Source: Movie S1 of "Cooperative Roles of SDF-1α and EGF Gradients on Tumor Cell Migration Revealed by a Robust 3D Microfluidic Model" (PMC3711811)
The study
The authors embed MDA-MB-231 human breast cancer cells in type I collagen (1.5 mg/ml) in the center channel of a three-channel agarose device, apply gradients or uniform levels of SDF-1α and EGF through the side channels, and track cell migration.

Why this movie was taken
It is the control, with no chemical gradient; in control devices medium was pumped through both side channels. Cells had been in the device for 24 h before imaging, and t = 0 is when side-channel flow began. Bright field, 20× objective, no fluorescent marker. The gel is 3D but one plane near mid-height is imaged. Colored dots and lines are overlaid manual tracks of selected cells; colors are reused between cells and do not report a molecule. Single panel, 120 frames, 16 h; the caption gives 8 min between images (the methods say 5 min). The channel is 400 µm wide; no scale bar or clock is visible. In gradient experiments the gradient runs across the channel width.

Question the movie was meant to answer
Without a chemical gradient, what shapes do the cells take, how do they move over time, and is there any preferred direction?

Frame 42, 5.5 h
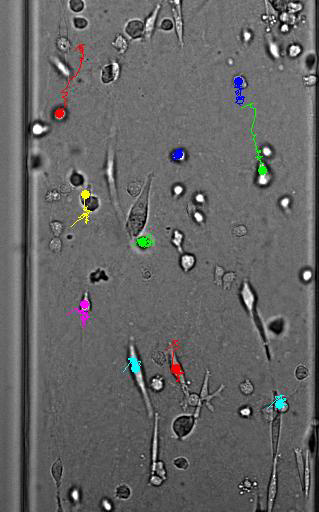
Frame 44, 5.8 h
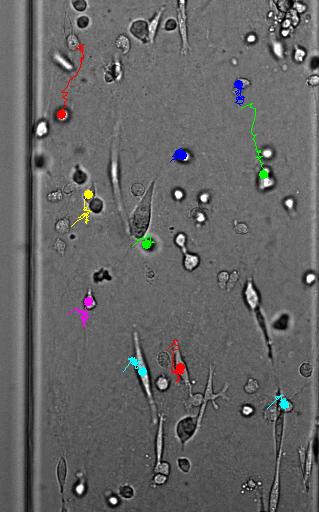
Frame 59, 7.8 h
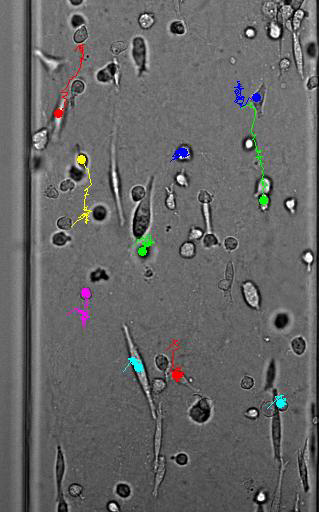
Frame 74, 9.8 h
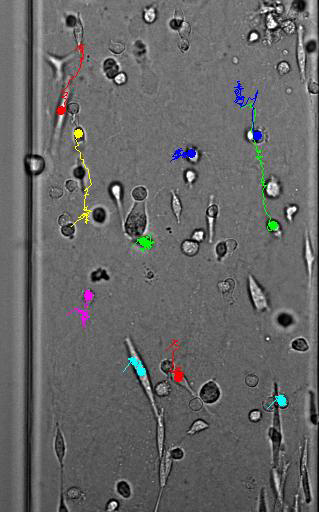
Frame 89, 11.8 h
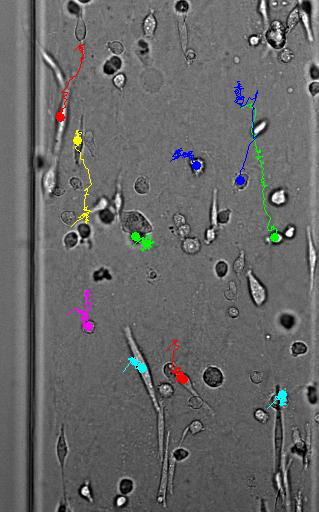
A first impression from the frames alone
One cell moves sideways onto a neighbour's old path, then follows it down-channel hours later. Seen: after hours of jitter in place, the upper far-half cell shifts across the channel at about 7.1-7.8 h, reaches the line its neighbour had travelled in the first hours, and runs down it until about 9.9 h. It then leaves toward mid-channel near a bright cell sitting on the same line. Notes 12-14 describe the steps but not the overlap with the old trail. Inference: the leader may have opened, aligned or coated a collagen path that stayed usable for hours, or both cells used an existing fibre bundle. Together with the near-wall cell that ran down its neighbour's route (Note 14), this is a second candidate for path reuse in a gradient-free control. Microtrack reuse in collagen is known from other work. The long delay, the sideways entry and the exit near another cell are what make this case interesting.

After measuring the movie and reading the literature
One cell briefly overlaps a neighbour's earlier trail
In a flat view of a 3D gel, one cancer cell out of ten tracked ran for about 55 µm along a line its next-door neighbour had drawn seven to eight hours earlier, but ordinary movement along the channel is enough to give such an overlap and nothing shows that the neighbour had made a path.

One event, in 1 of 10 tracked cells and 1 of 90 ordered track pairs, is the whole case. The two tests that would settle it, cell depth and an image of the collagen, cannot be made from this movie.

The cells are breast cancer cells in soft collagen without a chemical gradient. The reader saw one (blue marker) step sideways onto its neighbour's (green) old trail, follow it and leave. The flat picture is largely right. Blue lingers to frame 54, shifts across by frame 60, overshoots the trail by up to 15 px, returns, and runs down it during frames 63-76, for about 55 µm, 7-8 h after green. The marker stays on the same cell. Correcting for stage movement loosens the match: the part within 4 px falls from 100% to 69%.

The proposed cause, a path opened or coated by green, is not supported. The cells began about one cell diameter apart. Seven of 10 tracked cells in this control move more along the channel than across it; the other three hardly move, and the paper's control plot is elongated the same way (Fig 1D). Runs of other control cells, moved to blue's entry point, cover green's trail 71% on average; after drift correction, 7 of 14 (7 runs and mirror images) match or exceed blue. Part of green's early travel was a stretched, blurred cell rounding up, and blue was compact while green was blurred, suggesting different depths then.

Some measurements go against this reading. Without drift correction only 2 of 14 control runs equal blue. Runs from the gradient movie cover the trail only 27%, and that movie is only weakly channel-directed. After correction a straight line covers 46% at 4 px, though 100% at 6 px. No null models the sidestep. These leave room for a shared aligned collagen structure.

The gradient movie has 0 of 90 overlaps at any tolerance tried. The reader's near-wall candidate overlaps no tracked cell; an untracked dark cell does lie ahead on nearly the same route and is overtaken, which was not measured.

All five figures were opened; none reports path reuse, and the paper says that tracking was in one fixed plane. The nearest paper opened found mostly individual paths with occasional partial overlap and no benefit to later cells (PMC8956187). Footprint memory is proven on flat patterns (PMC8257581). What is left as new is one uncaused instance.

Judgement: ordinary projected overlap 76%, shared aligned structure 17%, path reuse about 5%.

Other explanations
1) Shared pre-existing channel-aligned collagen structure (contact guidance), about 17%. For: channel-directed motion in 7 of 10 cells; elongated cells lie along the channel (Fig 2A); flow in a channel can align gelling collagen (PMC8887745). Against: collagen not imaged; inlets plugged to stop slow flow during gelation; a general alignment explains it without one shared fibre. Overlaps with the best explanation.
2) Reuse of a channel or coating made by green, about 5%. For: order, delay, xy match, raw match better than most control runs. Against: overshoot, early exit, apparent depth difference at first passage, green's early travel partly a shape change, n = 1, match loosens with drift correction, 0 of 90 in S2. No positive evidence for it.
3) Blue attracted or deflected by the bright cell, about 2% for the run; more plausible for the exit only. For: images overlap at f70-76 and the bright cell jumps a few px at f77. Against: contact cannot be told from overlap at different depths.
4) Marker switch: rejected for blue at f60-80. Partial artefact in green's f8-10 jump and early drift: shown.
Depth caveat: focus changes over the movie (bright area 2.4% to 0.8%; stationary cells sharpen), so hour 1 and hour 9 cannot be compared by brightness.

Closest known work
PMC8956187 (opened), nearest: HT-1080 cells leaving spheroids in collagen; asks whether later cells follow earlier tracks and finds mostly distinct paths, occasional partial overlap (Fig 4D) and no gain in persistence for later cells. Same: short overlap of single-cell paths in collagen. Differs: cell line and spheroid source. Left as new: only this one instance, in MDA-MB-231 with a 7-8 h delay, without evidence of cause.
PMC8257581 (opened): long-lived fibronectin and laminin footprints on 1D/2D patterns; conditioned substrates change later cells. Same: the memory idea. Differs: flat patterned substrates, tested with conditioning.
PMC8887745 (opened): flow-aligned collagen steers HeLa spheroid invasion; supports rival 1.
PMC10729874 (abstract only): MDA-MB-231 in engineered collagen microtracks. PMC9110550 (abstract only): collagen channels.

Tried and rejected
Depth exclusion by brightness: overlay hides cell centres and focus changes, so only the same-frame comparison at f3-8 is used. Patch drift: contaminated by migrating cells; wall position used for x only. Marker switch: rejected. Uniform-shift control: too weak a null alone. Pooling S1 and S2 transplanted runs hid a difference (71% against 27%); now reported separately, and the earlier count of 5 of 28 at 90% or more is corrected to 3 of 28. Figs 4-5 opened; not relevant. If the interval were 5 min, the delay would shorten; 120 frames over 16 h fit 8 min.

